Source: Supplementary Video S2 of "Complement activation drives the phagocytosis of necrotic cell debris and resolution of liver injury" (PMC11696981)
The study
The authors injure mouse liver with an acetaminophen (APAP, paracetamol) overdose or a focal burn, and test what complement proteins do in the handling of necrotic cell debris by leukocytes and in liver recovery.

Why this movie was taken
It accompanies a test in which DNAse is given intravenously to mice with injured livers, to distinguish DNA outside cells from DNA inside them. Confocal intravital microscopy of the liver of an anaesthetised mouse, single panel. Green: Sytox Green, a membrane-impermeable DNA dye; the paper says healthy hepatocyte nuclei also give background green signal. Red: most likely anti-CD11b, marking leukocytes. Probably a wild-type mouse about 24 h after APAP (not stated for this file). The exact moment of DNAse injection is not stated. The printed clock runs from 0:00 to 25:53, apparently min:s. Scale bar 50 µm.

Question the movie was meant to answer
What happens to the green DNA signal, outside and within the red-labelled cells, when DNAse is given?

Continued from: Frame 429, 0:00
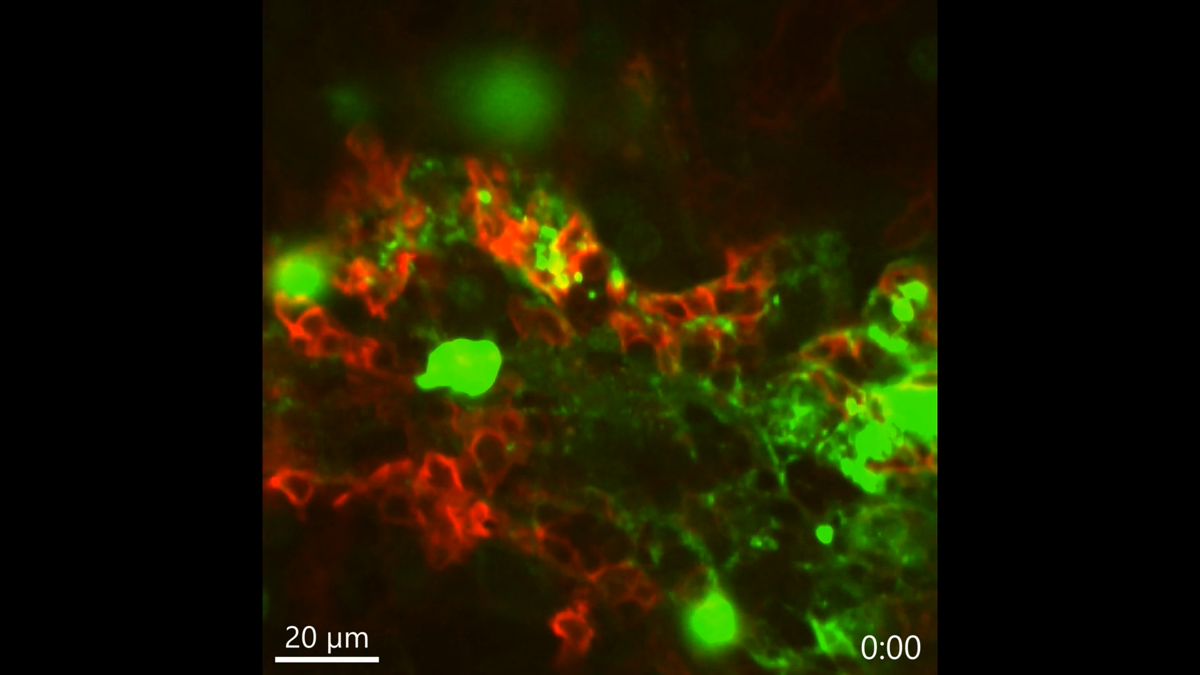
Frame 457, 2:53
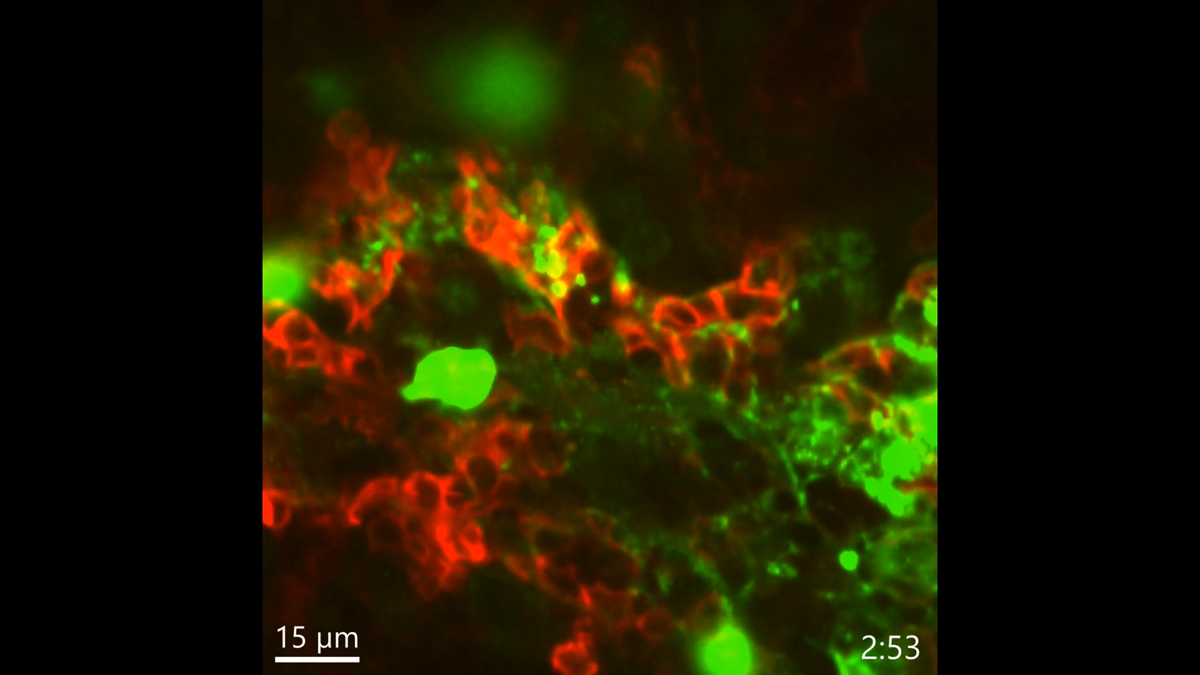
The leukocytes are already handling debris while the exposed DNA stays stable; the enlarged replay is now running, still before the DNAse label. The view now excludes the 40 µm mass. A compact body with a short tail, about 17 by 12 µm, lies beneath the upper leukocyte arch and keeps its shape and Sytox signal, as do the strands and the granular clump beside the rectangular block at the edge of the view. Neither dye bleaching nor the mouse's own nucleases remove them noticeably in three minutes.

The CD11b-positive cells remodel their membranes within this time. One in the upper row opens into a clear oval ring, its neighbour at the row's far end broadens, and a thin process below the lesion bends into an arch. This fits local crawling and probing, although small focus shifts also sharpen outlines.

Sytox-positive specks in the upper cluster rearrange among these cells, and one about 3 µm wide becomes a distinct round body overlapping CD11b, possibly phagosomal cargo. Another speck softens and dims while it shifts along its leukocyte, so it is probably slipping out of the plane, although digestion inside a phagosome could also dim it. Specks can therefore fade without DNAse, and dimming alone need not mean that the enzyme reached them.

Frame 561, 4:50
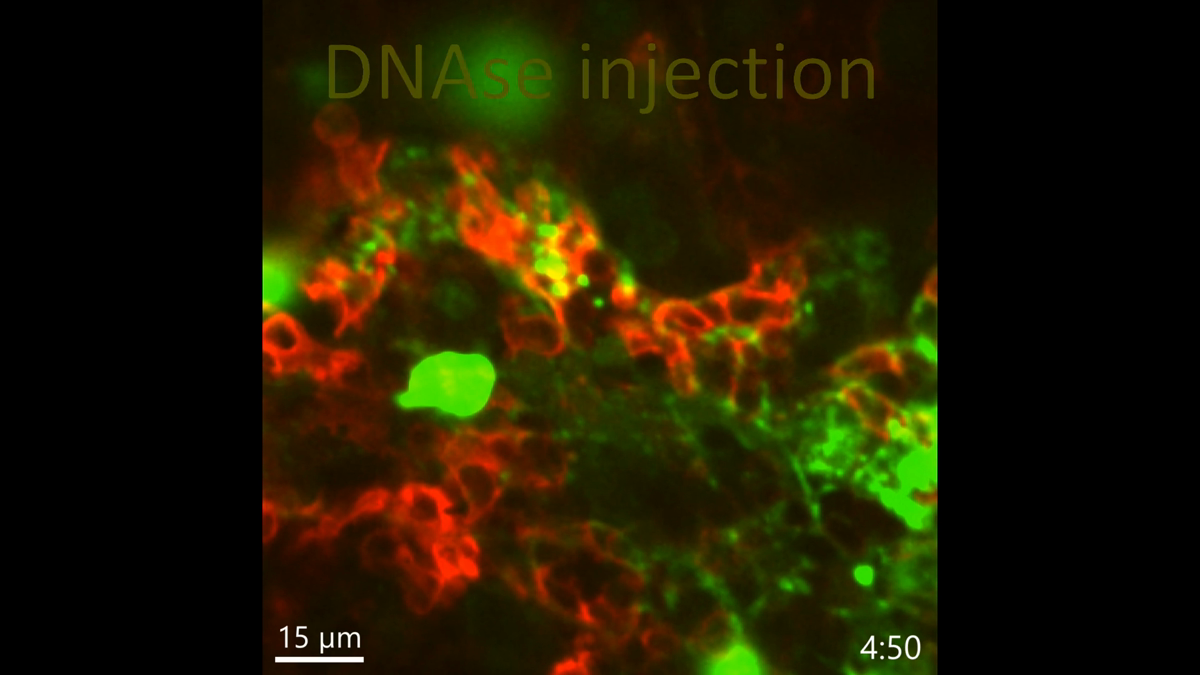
The exposed DNA has now passed through its whole untreated period essentially intact, and the liver is at the point where DNAse is given. The tailed body keeps its outline, and the strands and the small compact body below the granular clump keep their Sytox signal. The granules of that clump blur into broader patches before the injection label appears, and the specks in the upper leukocyte cluster soften at the same time, so this is probably a slight focus shift and not digestion. The printed clock reads 4:50 here and 4:58 in the wide view for the same last picture, so the injection lies in the pause after it and cannot be timed to the second.

The CD11b-positive cells go on remodelling without leaving the debris: one below the upper cluster becomes a clear ring, an arched process at the lesion's lower side stretches flatter, and an elongated profile sharpens against the granular clump. In the upper cluster, the Sytox-positive specks remain a group of bodies overlapping CD11b, some touching so closely that they merge in this softer plane. Enclosure in phagosomes is possible, but uptake itself is not visible. These bodies are the test for shielding from DNAse.

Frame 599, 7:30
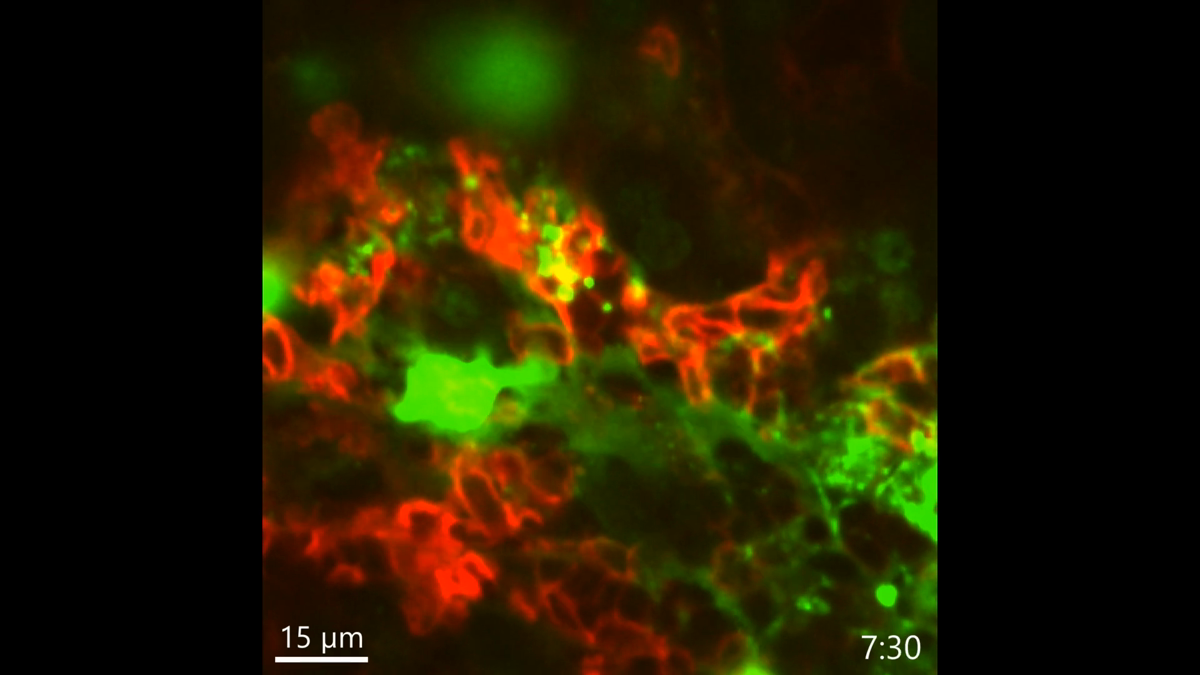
DNAse appears to have begun dismantling packed chromatin, which gives way suddenly after a lag of about two minutes from the label. The tailed body keeps its smooth outline until 6:46, and a faint haze forms beside it by about 7:01. By 7:30 its edge is ragged, a plume reaches about 10 µm toward the strip's middle, and its bright area has grown by some 70%, from about 140 to 240 µm². Probably early cuts left the chromatin tangled together, until enough had accumulated for the gel to loosen, swell and spill long fragments that still bind dye. Rupture of a remaining envelope or pulling by leukocytes could contribute, but neighbouring CD11b outlines stay sharp, so defocus does not explain it.

The haze flows around dark, rounded profiles, suggesting connected spaces between cells or corpses that exclude DNA. The strands and the small compact body below the granular clump persist, so digestion is uneven. Sytox-positive specks in the upper cluster regroup but stay bright, as expected for shielded cargo, while CD11b-positive cells keep changing shape in place.

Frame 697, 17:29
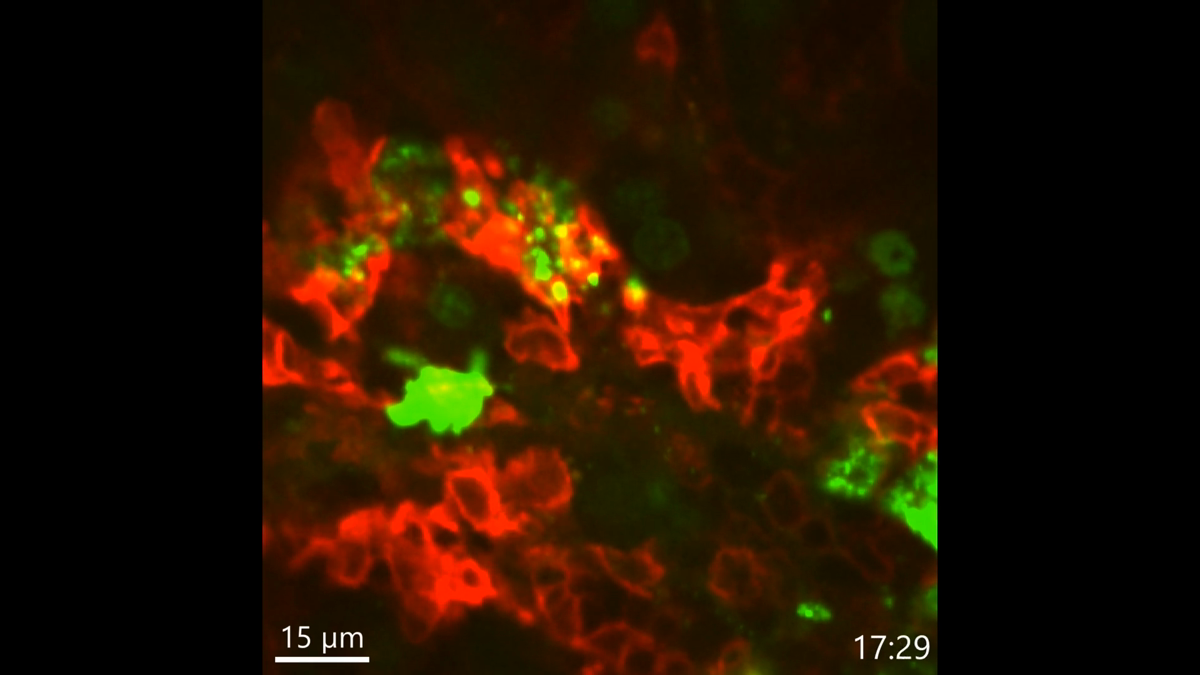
DNAse clears loosened DNA quickly in this part of the lesion, then stalls at a resistant remainder. The tailed body swells to about twice its bright area near 8:14, then by 10:55 is back to about its starting 140 µm², now ragged: the spilled chromatin was cleared while the dense core stayed. By then the plume, most of the haze and strands, and the small compact body below the granular clump have also gone, and the blurred body above the strip is fading out. Afterwards the core shrinks only slowly, to about 124 µm². Histone packing may protect it, or the CD11b signal overlapping it may be leukocyte membrane limiting access; saturated Sytox could hide internal loss.

Sytox-positive specks in the upper cluster persist as separate round bodies about 2–3 µm wide. One speck in the dark gap just outside the CD11b outlines stays bright until about 9:00 and is faint by 10:55, a contrast that supports enclosure of the others. The granular clump also persists in part without a clear CD11b outline, so engulfment is not the only protection. CD11b-positive rings stand out where the mesh lay, probably leukocytes partly masked by DNA before; arrival or further antibody binding may contribute.

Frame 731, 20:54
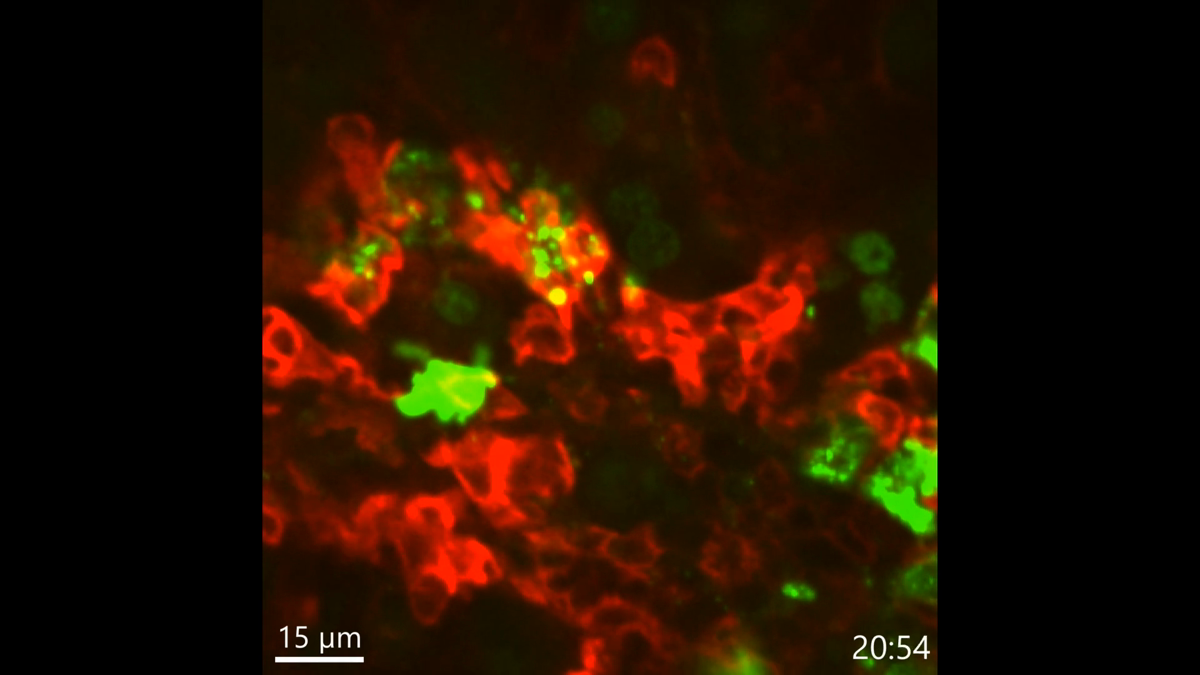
The resistant DNA holds while leukocytes keep working on it, so the fast phase of DNAse digestion is over here. The ragged core of the tailed body stays about 17 µm wide and loses only a few percent of its bright area. The specks in the upper cluster and the granular clump beside the former rectangular block also keep their Sytox signal; more of that clump comes into sight only because the view zooms out.

CD11b signal across the core changes from a faint patch into a clearer folded line running to its right tip. A leukocyte membrane is probably spreading over the core or pushing into it, though a neighbour moving in depth would look similar. In the upper cluster, a round body about 3 µm wide gains CD11b overlap by about 18:57, consistent with, but not proving, enclosed cargo. Below the core, one ring-shaped cell narrows its open interior, thickens its wall and extends a pointed process, yet stays in its cluster.

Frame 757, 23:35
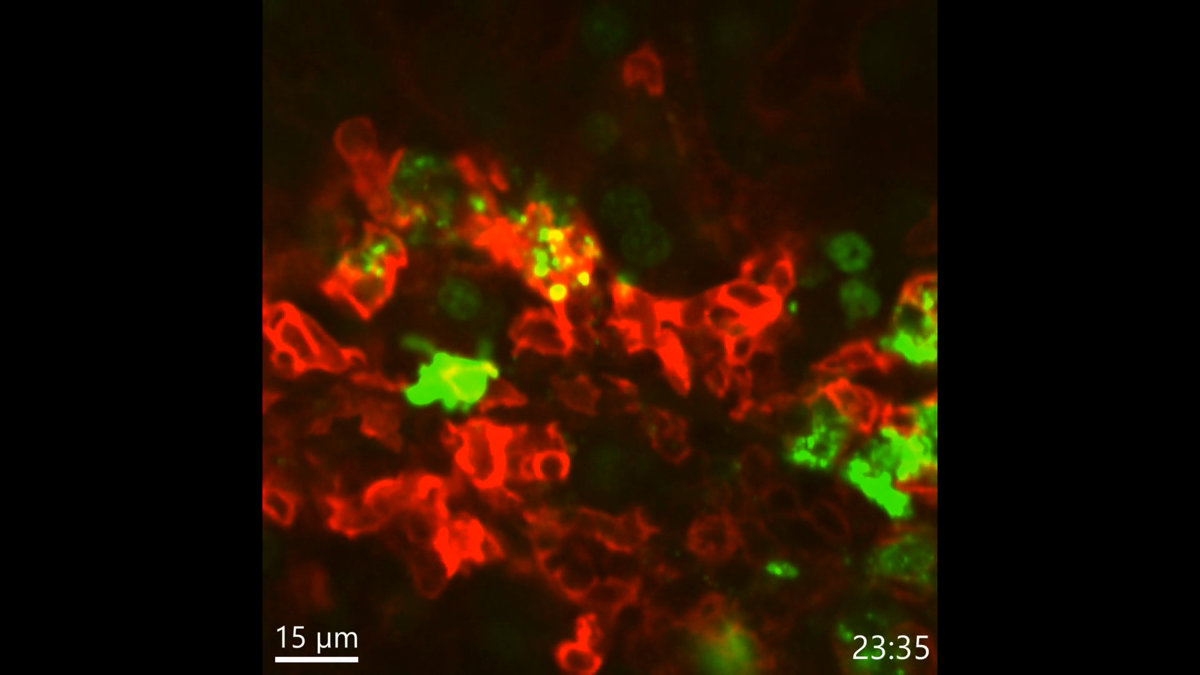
The leukocytes are changing which surfaces they contact, while the DNA they surround largely resists DNAse. The core of the tailed body keeps its ragged outline and its folded CD11b line but shrinks a little, from about 120 to 109 µm², so slow digestion may continue at its surface. Any membrane spreading over it has stalled or was already complete. A leukocyte beside the core first reaches its tip through a thin process. That link breaks up from about 22:21, and the cell gathers into a shorter, elongated double outline, probably by retracting the process, although it could have left the plane.

Below the core, a ring about 6 µm wide forms at the edge of a CD11b-positive cell from about 22:21 and is nearly closed by 23:35. It may be a phagocytic cup, a large vacuole or a small neighbour entering focus. Its interior lacks Sytox signal, so any cargo is not detectable DNA. In the upper cluster, the round bodies persist and a few gain CD11b overlap, consistent with continued enclosure of shielded DNA.

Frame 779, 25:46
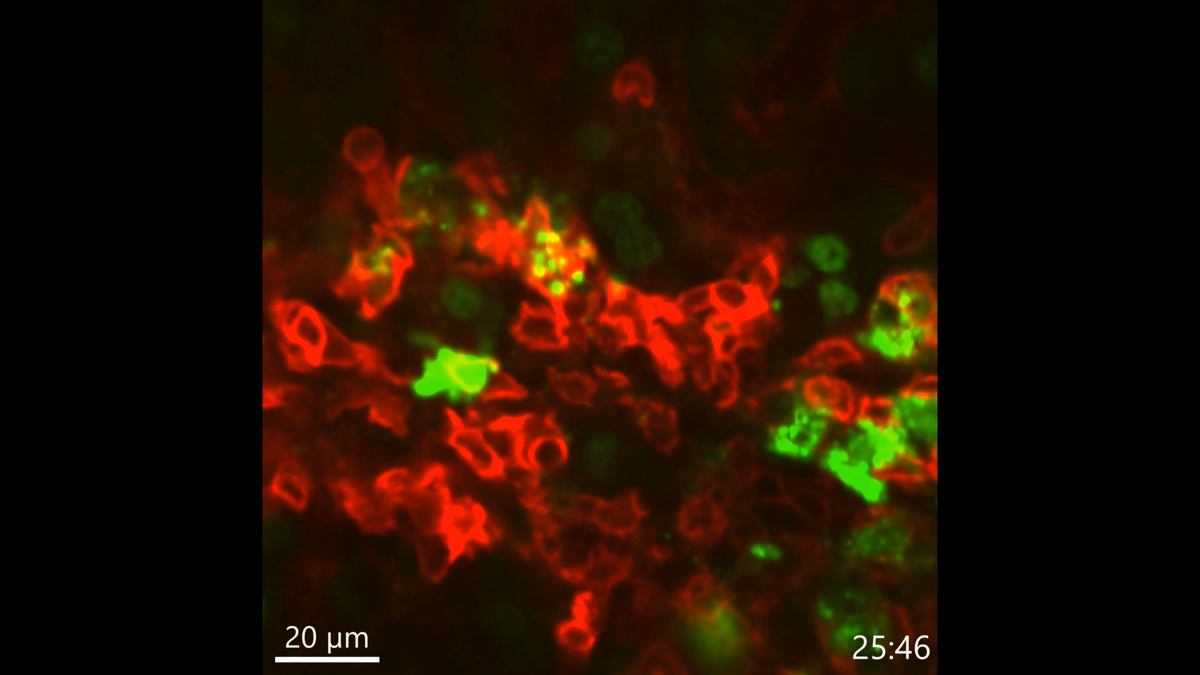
Most of the remaining DNA still resists DNAse, while the leukocytes around it keep remodelling without leaving. Over these two minutes the core of the tailed body keeps its folded CD11b line but goes on shrinking slowly, by about a tenth, perhaps from continued surface digestion or a slight focus shift. The granular clump keeps its form and Sytox signal; more of it shows only because the view widens.

Beside that clump, a CD11b-positive cell changes from a pointed outline with a thin process into a rounded profile, mostly by 24:48, probably by retracting the process. The far-left cell near the core tapers back toward it by 25:46, so contacts may be made and withdrawn repeatedly. Below the core, the small ring opens to about 7–8 µm and remains free of Sytox, which makes a large vacuole or neighbouring cell at least as plausible as a phagocytic cup.

In the upper cluster, the two lowest round bodies lose much of their CD11b overlap around 24:48 but keep their DNA signal. Overlap can therefore reverse as membranes move or focus shifts, so it is a weak sign of enclosure, and resistance to DNAse is the steadier evidence.

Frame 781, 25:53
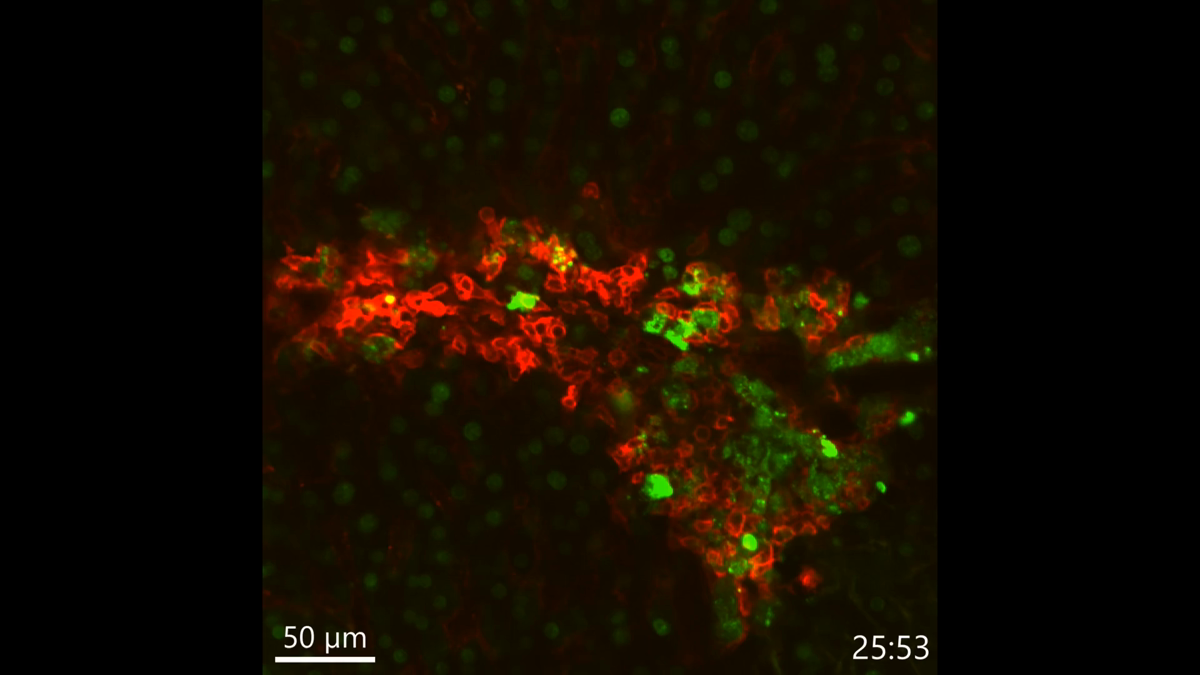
The liver does not visibly change in these seven seconds: the view widens back to the whole lesion, and the core of the tailed body, the upper cluster's specks and the ring-shaped CD11b-positive cells keep their form.

The wide view shows that escape from DNAse takes more than one form. Small specks sit among CD11b-positive cells, as expected for engulfed cargo, while the round body at the lesion's lower tip has stayed bright throughout, perhaps through dense packing or poor enzyme access. The body at the lower-left edge, up to about 15 µm wide, is a different case: it grew from small specks in haze, so it reports a gain of stainable DNA and not survival. A cell losing membrane integrity, debris gathered by leukocytes or movement into focus could produce it. Dim granular signal also remains across the lower lesion and along the right margin, so DNAse removed much of the exposed DNA but not all.

CD11b-positive cells remain concentrated in the lesion, while the surrounding hepatocyte nuclei stay round and faint. Leukocyte retention therefore does not seem to need the digested DNA, at least over 26 minutes; other debris or chemoattractants probably hold them there.

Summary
Hepatocytes killed by injury, presumably acetaminophen, spill DNA into a necrotic strip, where CD11b-positive leukocytes gather to break up the debris. Sytox marks this DNA because it lacks an intact membrane barrier. Before the DNAse label, in about three and a half minutes of real recording, strands, compact bodies and the large mass were stable while leukocytes changed shape in place. After DNAse the deposits went one after another. Strands between the left cluster's leukocytes faded by about 7:10. The tailed body in the upper strip began to shed a plume about 7:30, swelled to twice its bright area, and was back to its starting area, as a ragged core, by 10:55. Most mesh strands were gone by about 10:00, blurred bodies above the strip by about 12:00, and the bright core of the large mass by about 15:30. Digestion then slowed to a near plateau, leaving granular residue, the slowly shrinking core and small bodies among leukocytes. Leukocytes stayed until 25:53, remodelling their membranes, so the digested DNA is probably not what holds them.

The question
DNAse removes much of the DNA outside leukocytes, while many Sytox-positive specks within the upper CD11b-positive cluster persist. The wide frames at 0:00 and 25:37 show the first point clearly: strands and nearly all the bright area of the large mass are lost, while hepatocyte nuclei end slightly brighter, arguing against bleaching. The enlarged frames show the second: round bodies 2–3 µm wide persist at 17:29, while a speck just outside the CD11b outlines faded between about 9:00 and 10:55. The movie therefore answers clearly for exposed DNA but only partly for intracellular DNA. One plane cannot prove enclosure, CD11b overlap came and went, strands among the left cluster's leukocytes were lost, and some bodies without a CD11b outline resisted. There is no vehicle-injected control, and the pause at injection hides its exact time.

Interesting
1. The lower-left body grew about fivefold in Sytox-positive area while most exposed DNA was lost, and its growth began before DNAse. It could be a cell losing membrane integrity, debris gathered by leukocytes, or movement into focus. The gain is certain, its cause is not, but DNAse cannot have started it. Z-stacks with a viability reporter and a vehicle control would help.

2. Each deposit held for its own delay and then gave way, and the tailed body swelled before it shed chromatin, leaving a resistant core. Packing and enzyme access may set the delay. In other work plasmin helps DNase 1 cut chromatin in vitro by cleaving linker histone H1 (PMC11294570), so the core may need a protease as well. I am fairly confident of the kinetics, though saturation hides early loss, and not of the mechanism. Histone staining, and DNAse with or without plasmin, could test it.

3. CD11b signal rose by nearly a fifth, but nearly half of that came before DNAse. CD11b-positive cells also appeared in the strip's middle after the mesh was lost. Clearing DNA may open paths or unmask cells, but continuing antibody binding, recruitment or focus shift explains the early part better. Confidence that DNAse caused any of it is low. Tracking leukocytes with a genetic reporter in DNAse- and vehicle-treated mice would separate these.

